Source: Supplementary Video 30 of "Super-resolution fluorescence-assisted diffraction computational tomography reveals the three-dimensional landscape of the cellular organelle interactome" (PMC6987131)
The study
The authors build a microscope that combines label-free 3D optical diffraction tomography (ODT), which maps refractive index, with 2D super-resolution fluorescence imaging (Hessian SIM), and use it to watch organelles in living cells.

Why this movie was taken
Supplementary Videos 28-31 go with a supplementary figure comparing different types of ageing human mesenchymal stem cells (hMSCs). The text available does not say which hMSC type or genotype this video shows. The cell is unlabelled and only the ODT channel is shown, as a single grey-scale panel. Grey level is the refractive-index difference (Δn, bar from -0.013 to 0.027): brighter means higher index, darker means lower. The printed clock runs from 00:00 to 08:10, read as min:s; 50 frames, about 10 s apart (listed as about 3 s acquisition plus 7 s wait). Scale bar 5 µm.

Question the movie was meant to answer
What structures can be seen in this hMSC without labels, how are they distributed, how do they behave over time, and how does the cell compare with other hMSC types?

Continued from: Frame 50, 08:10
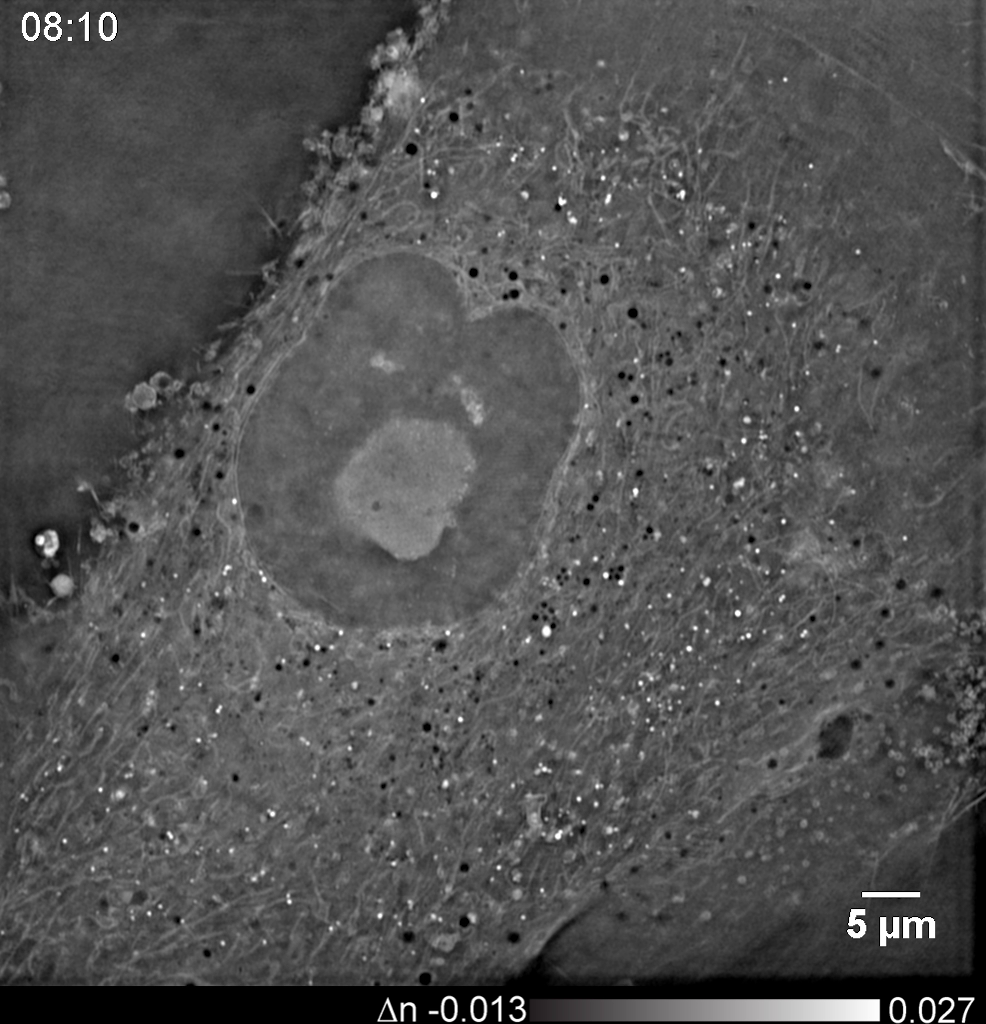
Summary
This interphase hMSC rearranges crowded cytoplasm around a structurally stable nucleus. From 00:00 to 08:10 the notched envelope, lobed nucleolus and two dense nuclear bodies keep their relative positions. One nucleolar cavity fades from about 02:50 and faintly returns by 05:50, probably through focus. Low-index vacuoles, bright granules (probably lipid droplets) and thread-like, probably mitochondrial, organelles move unevenly. Most vacuoles in the strip beside the free edge creep the same way along the thread bundle, away from the nuclear notch, by a median of 0.3–0.7 µm per 70 s; the fastest outrun it, reaching about 2 µm, through motors or sheared cytoskeletal flow.

The nucleus moves steadily by about 3.1 µm: roughly 2.6 µm along this flank in the same direction and 1.7 µm toward the free edge. The edge beside it moves outward by a similar 1.7–1.9 µm. A fibre at the far side and the lower margin shift by about 0.5 µm and loose bodies off the cell by about 0.7 µm, so drift explains only a small part. On the opposite side the margin moves inward by about 1.5 µm and fine fibres lie outside it, as at a retracting rear. About 0.4 µm/min would fit slow mesenchymal migration, although no clear lamellipodium appears.

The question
The movie answers partly. Frame 00:00 shows the structures and their distribution: nucleus, envelope, nucleolus, threads, granules, vacuoles crowded around the nucleus, and blebs or membrane remnants along the free edge. Identities beyond the nucleus and nucleolus rest on shape and index alone. Behaviour is clear for nuclear position, the free edge and isolated vacuoles, but less so for threads, which enter and leave focus between 10 s frames, so fusion or growth cannot be claimed. Comparison with the other hMSCs is only descriptive. The cell in Video 28 is smaller, with a nucleus about 15 × 20 µm, a small faint nucleolus and many bright granules; those in Videos 29 and 31 have large nuclei like this one, the first with a branched nucleolus and dense vacuole crowding, the second with a compact nucleolus and long threads. One large nucleolus is typical of senescent fibroblasts (PMC5456395), but with one unidentified cell per video no difference can be assigned to type or age.

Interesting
First, the nucleus and the dense granule with vacuoles beneath it move in different directions, changing their relative position by about 5 µm between 00:00 and 08:10. The nucleus may be pulled through sheared cytoplasm. I am confident of the displacement, not the cause. Fixed beads would confirm the drift limit; disrupting LINC complexes or inhibiting myosin II would test pulling.

Second, the vacuoles in the nuclear notch largely travel with the nucleus, although the upper two separate from about 2.2 to 3.4 µm. Tethering to the envelope or trapping in the fold could explain this; confidence is moderate. Labelling ER and microtubules, then depolymerising microtubules, would help separate them.

Third, the large low-index body on the opposite flank shrinks to about half its area in this plane, from roughly 21 to 11 µm², while its centre shifts about 3 µm toward the nucleus. A vacuole losing fluid, a closing membrane recess, or slow exit from the focal plane could each do this; confidence is low. A membrane-impermeant dye would enter a recess but not a sealed vacuole, and the full 3D stack would settle the focus question.

